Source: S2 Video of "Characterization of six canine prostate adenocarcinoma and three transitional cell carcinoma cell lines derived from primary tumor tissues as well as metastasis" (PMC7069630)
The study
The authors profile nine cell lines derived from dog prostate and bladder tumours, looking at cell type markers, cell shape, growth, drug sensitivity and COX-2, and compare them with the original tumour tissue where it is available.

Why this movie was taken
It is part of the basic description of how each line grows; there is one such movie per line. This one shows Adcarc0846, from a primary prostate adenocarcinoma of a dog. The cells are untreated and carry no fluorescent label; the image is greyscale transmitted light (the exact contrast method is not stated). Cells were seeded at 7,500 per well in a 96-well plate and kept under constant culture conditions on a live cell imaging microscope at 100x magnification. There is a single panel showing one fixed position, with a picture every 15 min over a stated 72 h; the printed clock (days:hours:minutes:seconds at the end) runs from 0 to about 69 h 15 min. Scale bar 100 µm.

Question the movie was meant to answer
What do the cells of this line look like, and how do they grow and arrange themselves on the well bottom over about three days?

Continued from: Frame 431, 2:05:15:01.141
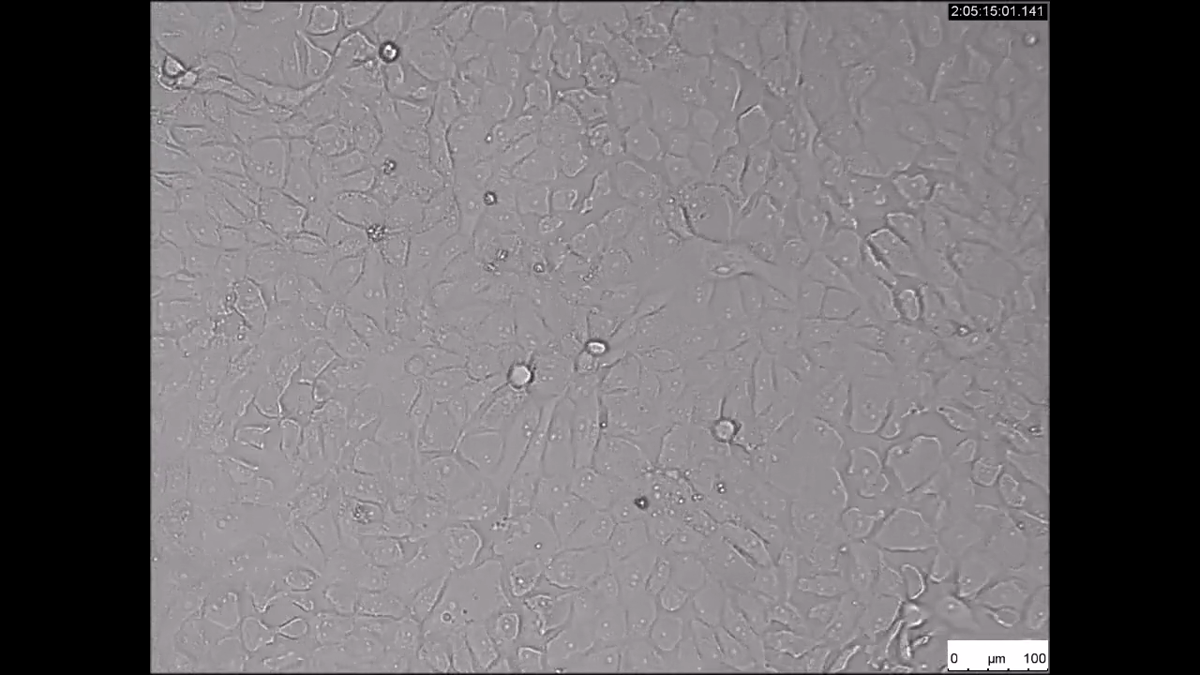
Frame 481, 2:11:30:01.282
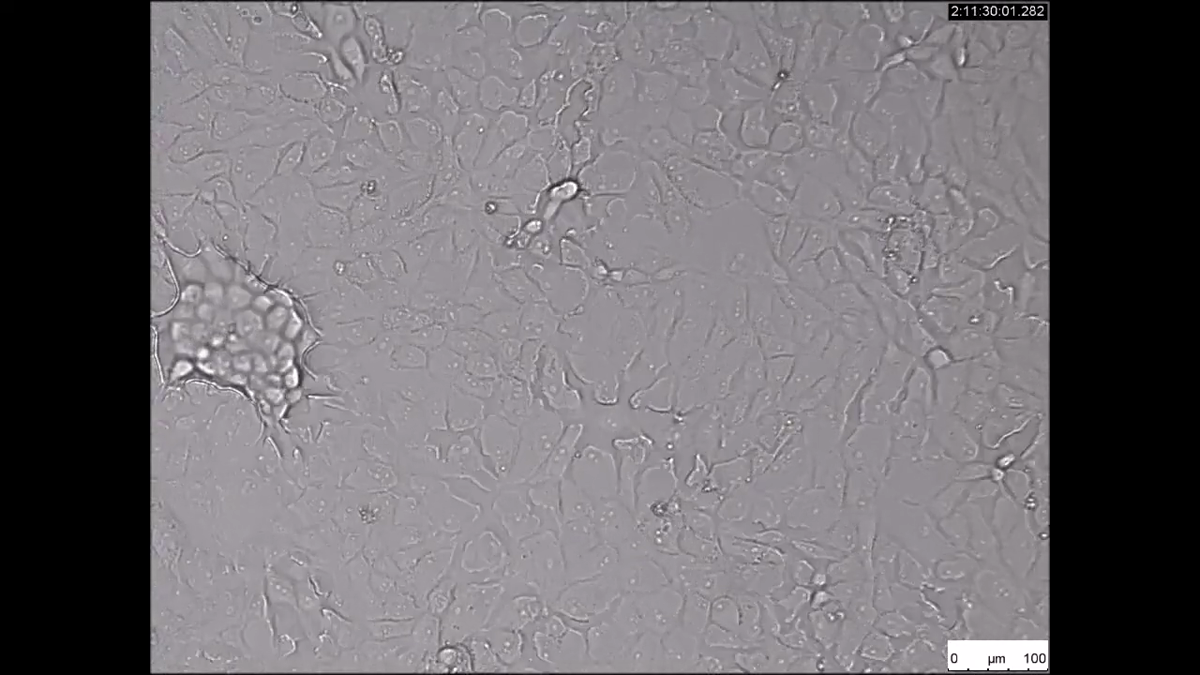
A patch of the tumour sheet lifts, spreads and then contracts as one cohesive unit. At one lateral margin smooth, slightly blurred cells appear from 55:30, and by 56:00 a patch of thick polygons stands inside a scalloped rim. It widens over resident cells until about 57:45, when it spans more than 200 µm along the margin. Within the next 45 min it shrinks to a dense strip of small, tall cells about 80 µm wide, pulling on retraction fibres, with flat cells left where its outer part had been. Lifting before bunching suggests a fluid-filled dome that loses volume while actomyosin tension gathers the joined cells; other epithelia form such domes (PMC10690596). By 59:30 the cluster has broadened again as neighbours lift beside it.

Near the upper margin a smaller ring with a ridged rim opens by 56:15 and encloses blurred cells by 58:30, with thickened cells at its lower end, then narrows by 59:30. This is probably a second, minor lift.

The sphere near the parallel bundle becomes unequally lobed at 55:15, is single again at 56:00, and flattens into one cell by 57:00. After more than five hours round with no clear second cell, this looks like delayed mitosis ending without division, though temporary detachment is possible. Polygonal borders have faded across the middle of the sheet, so the cobblestone is impermanent.

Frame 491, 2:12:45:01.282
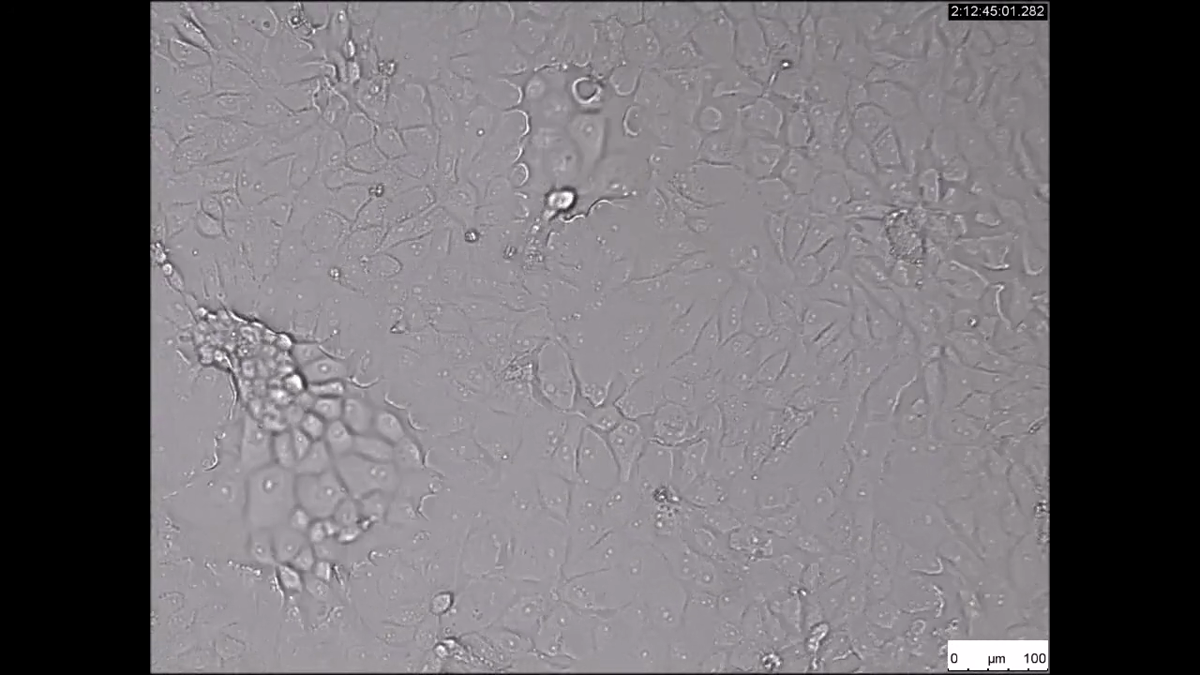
The tumour sheet is losing its hold on the plastic along a moving front, while its cells stay joined to one another. Within 15 min of the last frame, smooth, slightly defocused polygonal cells with scalloped margins appear beside the dense cluster, and by 60:15 this zone already reaches well over 100 µm farther into flat sheet. A granular remnant ahead of the front barely shifts as the zone takes it in, so the change passes through resident cells rather than carrying in migrants.

The blurred interiors suggest raised cells. Contraction may be peeling the sheet off, or fluid pumped beneath may be lifting it as a dome, as in some cultured epithelia; both need firm junctions. The cluster's far end meanwhile narrows and draws out a beaded strand toward the field margin, favouring tension there.

Near the upper margin, where the small ring had narrowed, a second patch lifts by 60:30 and by 60:45 has arched borders around smooth cells. Adhesion failure is therefore not confined to one site, and the upper site seems to be a weak spot that lifts more than once.

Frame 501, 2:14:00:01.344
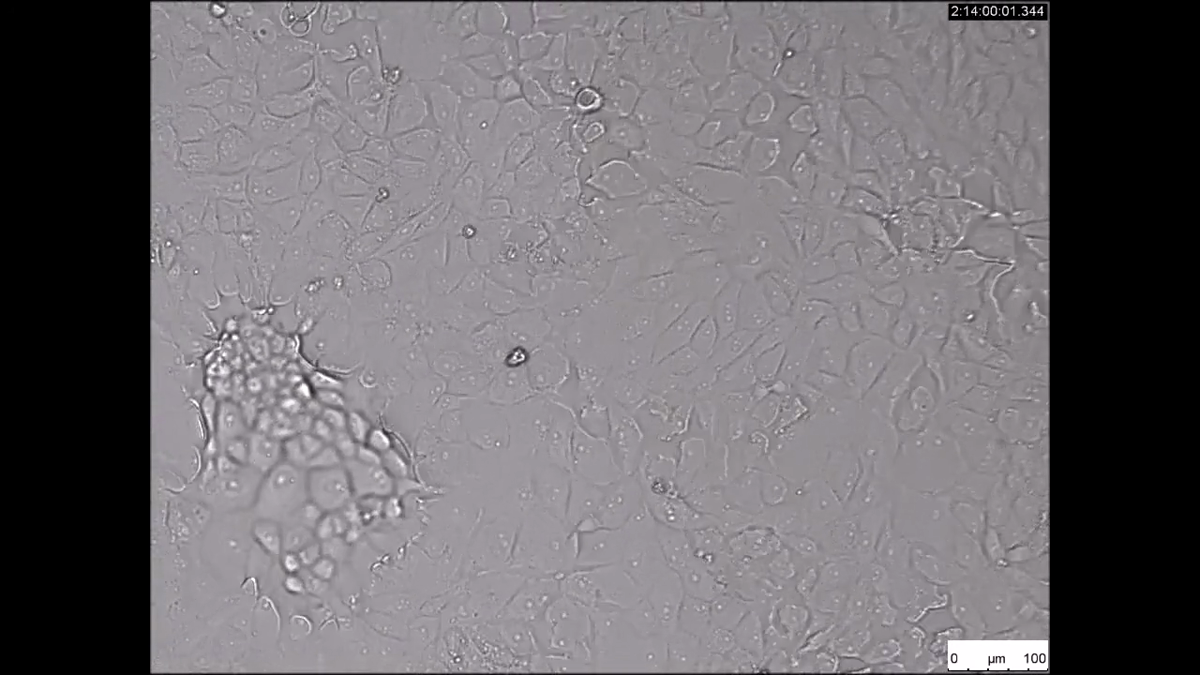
The tumour sheet's smaller raised patch deflates while the larger one holds. Near the upper margin, cells stay smooth and scallop-edged until 61:30, with the patch even extending, then subside within 15 min and look mostly flat by 62:00. Such slow rise and abrupt fall fits a fluid-filled dome venting through a leak, as in other transporting epithelia, although sudden re-adhesion is possible. Last note's "adhesion failure" there was thus transient lifting.

The larger patch looks more mixed. Its strand toward the field margin is lost, its neck shortens into a blunt, spiked end, and smooth cells join its concave flank by 61:15, suggesting recoil plus local detachment. Its other edges shift back and forth, so the front is no longer simply advancing.

Division continues around the patches: in the lower sheet, an oval cell becomes paired lobes at 61:00 and flattens by 61:15; another repeats this between 61:30 and 62:00. Those timings fit cytokinesis, though chromosomes remain unseen.

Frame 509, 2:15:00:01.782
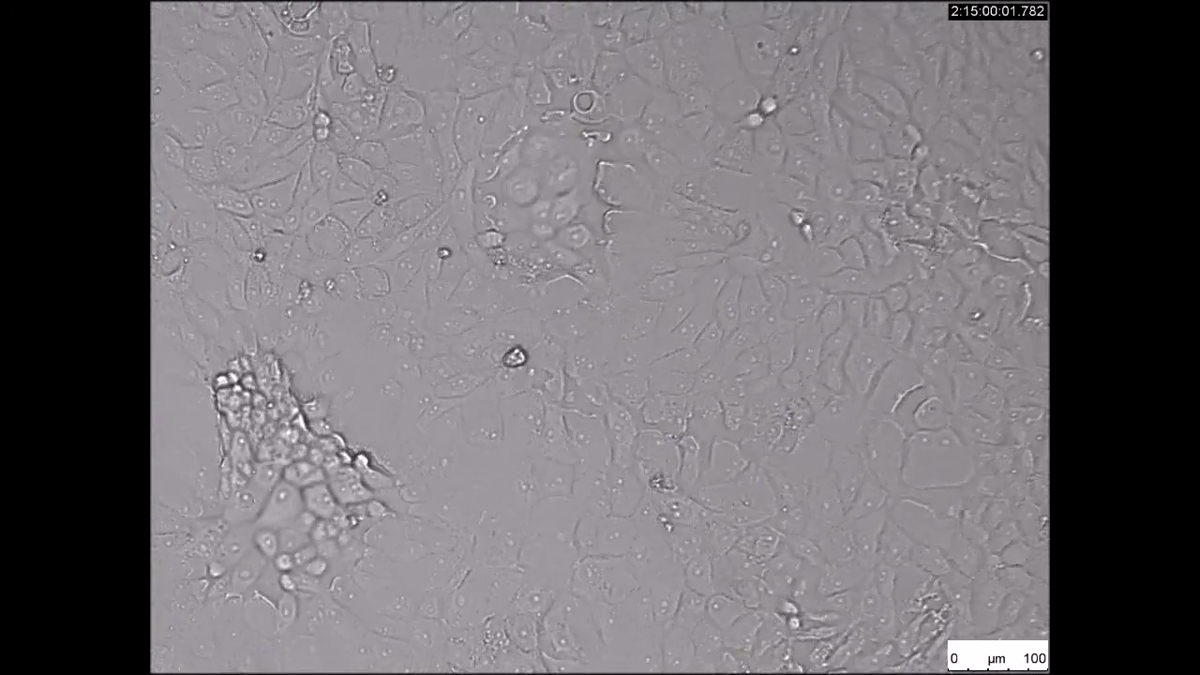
The tumour sheet lifts again at its upper site while its large raised patch shrinks. Faintly blurred cells appear by 62:30 over much of the ground that went flat 45 min earlier, and by 63:00 they form a rounded patch over 100 µm across, ringed by scalloped, beaded margins. Its cells look defocused and broad rather than bunched, with no dense cluster first. This favours fluid collecting beneath joined cells, with the rim marking where adhesion gives way; without a height measurement this stays an inference. Repeated lifting at one place suggests either weak re-adhesion there or a steady local supply of fluid.

The large patch draws in about 50 µm at its blunt end and loses most of its spikes. Its lower scalloped rim fades by 62:45, probably as the edge settles back, while the dense part turns crumpled, consistent with partial deflation plus continuing contraction. Thin resident cells or bare plastic could lie in its wake.

Division goes on: a rounded cell in the upper sheet at 62:45 is two-lobed by 63:00, and a thickened cell elsewhere becomes a refractile pair in the same 15 min.

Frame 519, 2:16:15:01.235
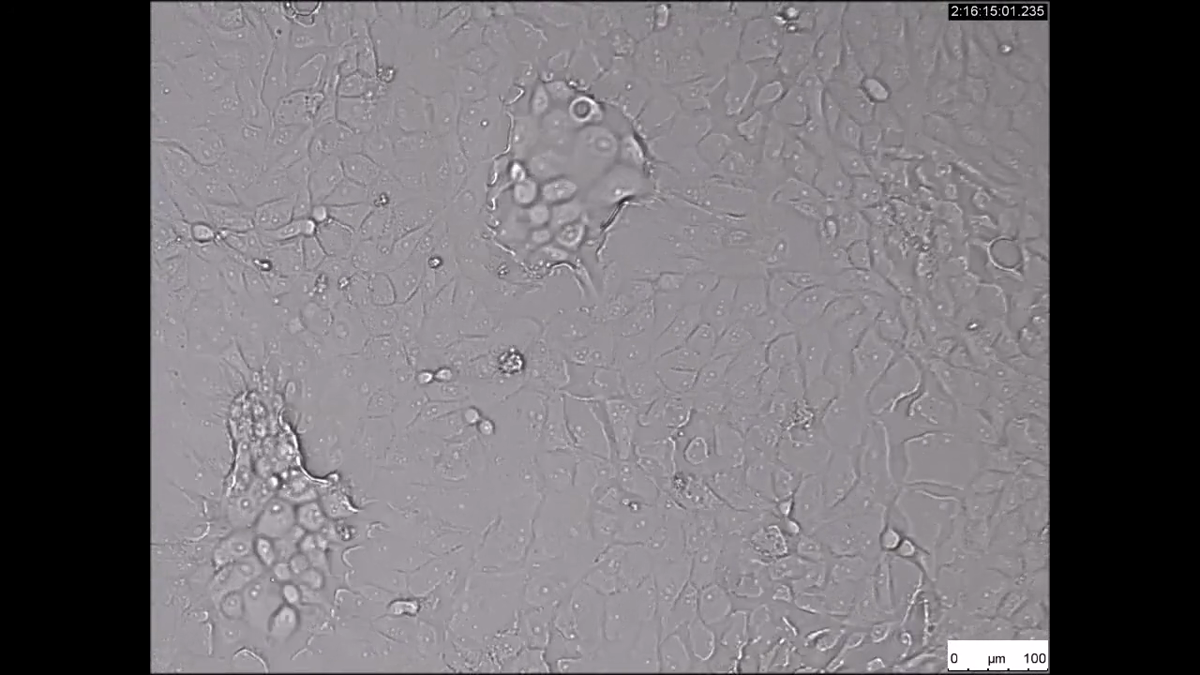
The tumour sheet is lifting over a wider area at its upper site while cells elsewhere divide. The upper patch grows to about 200 µm in its long dimension by 64:15, and its rim sweeps past a ring-shaped body that barely moves, so adhesion is failing outward beneath resident cells. Its cells are smooth and well spaced, and the rim sharpens as radial fibres hold on. This suits fluid accumulating under a sealed layer better than contraction alone. The large patch is mixed: its dense end narrows and its spiked flank pulls in, yet smooth cells extend its opposite end, so "shrinks" was too simple.

Division is especially clear near the large patch. Two flat cells become thick ovals by 63:45 and pairs by 64:00 and 64:15; a third is paired at 64:00 and almost flat 15 min later. In this crowded sheet most dividing cells still round briefly and incompletely, probably because they keep hold of their neighbours, though chromosomes remain unseen. The compact refractile remnant nearby becomes a knobbly cluster, probably through continued fragmentation.

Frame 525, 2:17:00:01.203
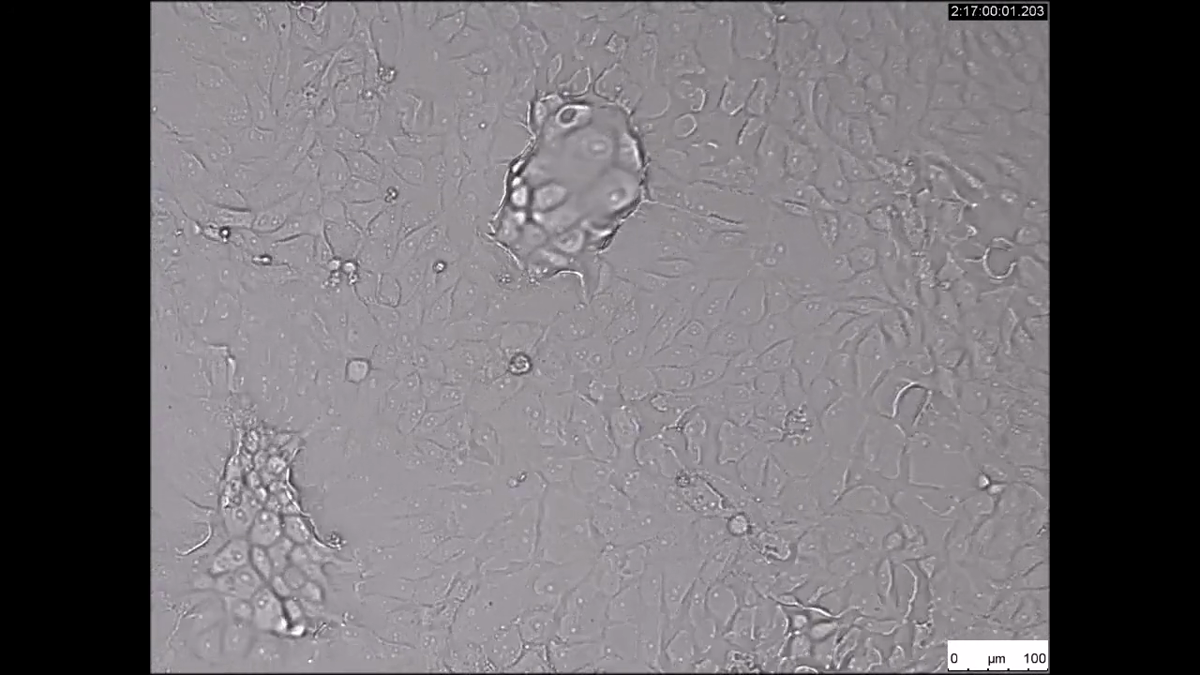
The tumour sheet's upper raised patch is now pulling in at its base while probably bulging higher. Its top edge and upper flank retreat by 65:00, leaving spread cells outside, while the rim thickens and the cells inside blur further. A dark crease appears between inner cells by 64:30 and persists, suggesting buckling. Fluid pressure alone should push the rim outward, so actomyosin contraction, perhaps with partial re-adhesion at the edge, probably acts too. The large patch likewise retracts its tapered end by a few tens of micrometres, leaving a strand, and folds at its opposite end.

Division continues nearby. Both pairs seen at 64:15 have largely flattened by 64:30, as daughters respreading would. Another cell rounds by 64:45 and is paired by 65:00, and a third rounds within the last 15 min.

The knobbly remnant condenses into a smooth-rimmed ball by 64:45, so "continued fragmentation" does not fit; the flat cell around it may be engulfing it, but this is a guess.

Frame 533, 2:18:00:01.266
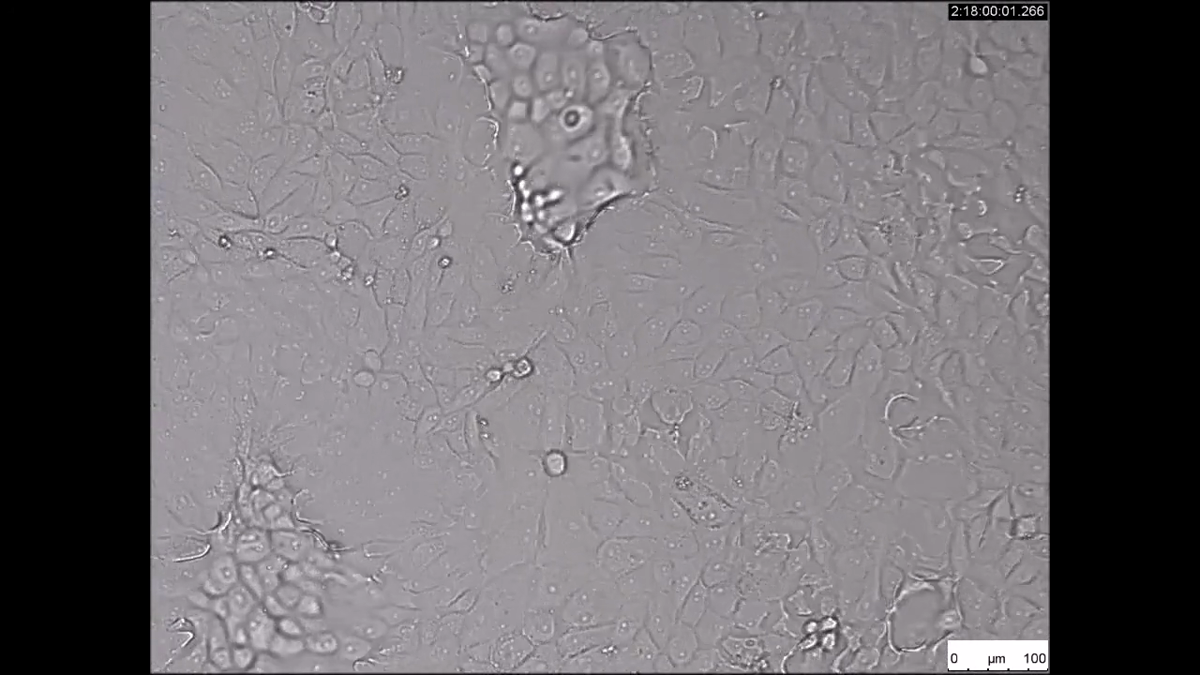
The tumour sheet's upper raised patch releases its compressed shape by spreading toward the field's upper edge while still pulling in at its lower end. Smooth cells begin to emerge beyond the dark rim by 65:15, and within the next 15 min the patch extends about 80 µm, reaching almost to the edge of the field. Several micrometres per minute is too fast for crawling, so resident cells are being lifted. Its interior sharpens as it widens, so fluid has probably redistributed beneath more cells and lowered the dome. The lower rim meanwhile retreats, bunching cells and leaving beads that are probably torn adhesion remnants. The large patch loosens and loses its fold, with fading edges along one flank suggesting re-adhesion. A small arched border in the lower sheet may mark another lifting site.

Division continues: the newly rounded cell stays round at 65:15, is paired by 65:30, and flattens by 66:00, so the whole shape change takes about an hour. The cell beside the remnant rounds and pairs too, leaving the ball at its edge, which weakens last note's engulfment guess. Another cell rounds by 66:00.

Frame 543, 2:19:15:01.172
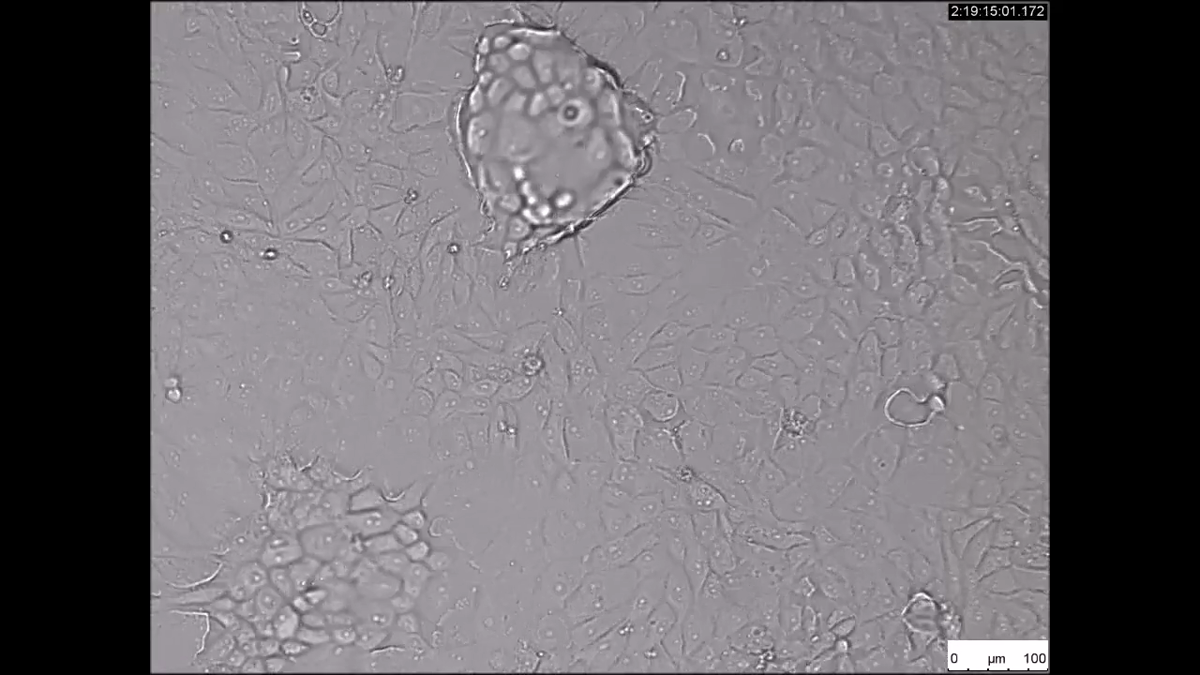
The tumour sheet's upper raised patch regains tension, becoming a rounder, taller-looking dome after its brief spread. Smooth cells first lift beyond its lower flank from 66:15 to 66:45, taking the bright bunched bodies inside the rim. By 67:00 the outline evens out, and at 67:15 a thick, almost continuous rim encloses blurred cells. Fluid has probably collected again beneath joined cells while contraction rounds the edge, so last note's lowering was one phase of a cycle.

The large patch does the opposite: its cells sharpen and broaden into flat polygons, and its border advances a few tens of micrometres over resident cells from 66:45, probably as tension or trapped fluid spreads out. A small arched ring in the lower sheet shrinks by 67:15, through settling or gap closure.

Division continues beside these lifts. The cell that rounded at 66:00 is paired at 66:15 and flat by 66:45, while another at the far margin rounds by 67:00 and pairs 15 min later, so the crowded sheet is still proliferating.

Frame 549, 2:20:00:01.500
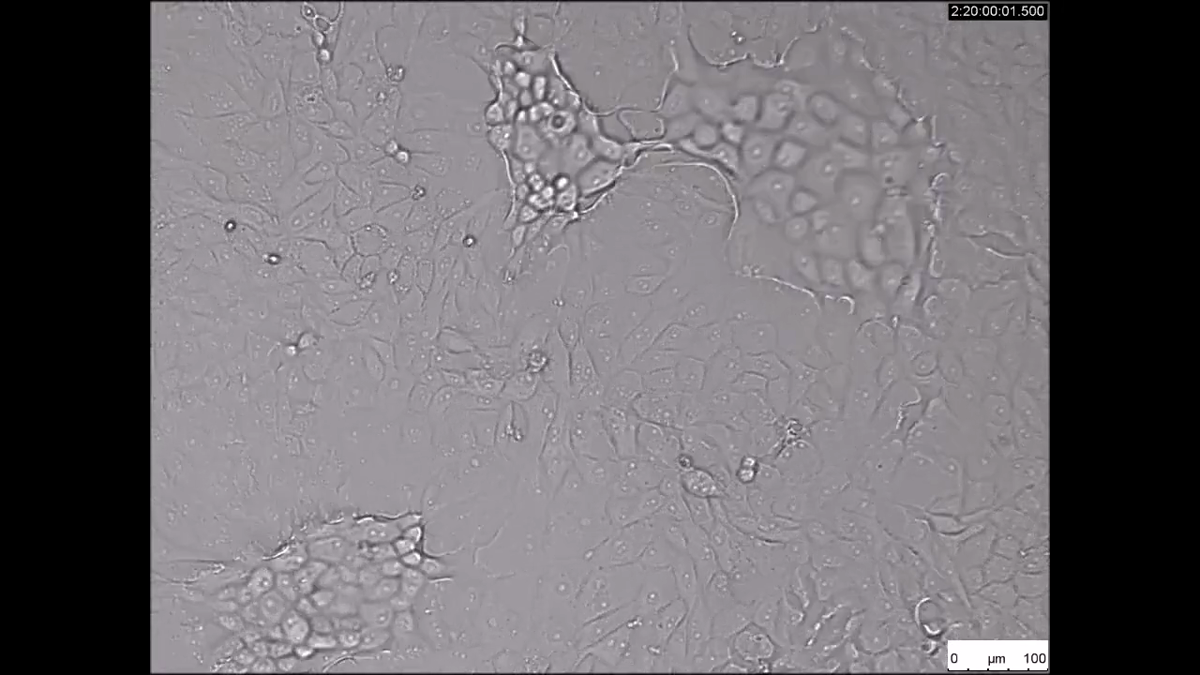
The tumour sheet's tall dome apparently empties sideways, and its fluid probably lifts the neighbouring cells. A blurred patch appears beyond its flank by 67:30 while the dome still looks full. The patch then widens to nearly 300 µm by 68:00, as the dome collapses into a narrow, crumpled group whose cells sharpen and bunch. A thin stalk joins the two, a possible channel. The front travels several micrometres per minute, too fast for crawling, and leaves evenly spaced polygons, so joined resident cells are being peeled off the plastic. Independent lifting there, with contraction emptying the dome, remains possible.

The lower patch's recent advance reverses: its upper border retreats about 50 µm into a thicker, spiked edge, through recoil or re-adhesion. The arched ring in the lower sheet is gone by 67:45.

Three widely separated cells are round at 67:45 and paired by 68:00, and the pair at the far margin flattens, so division continues during the upheaval.

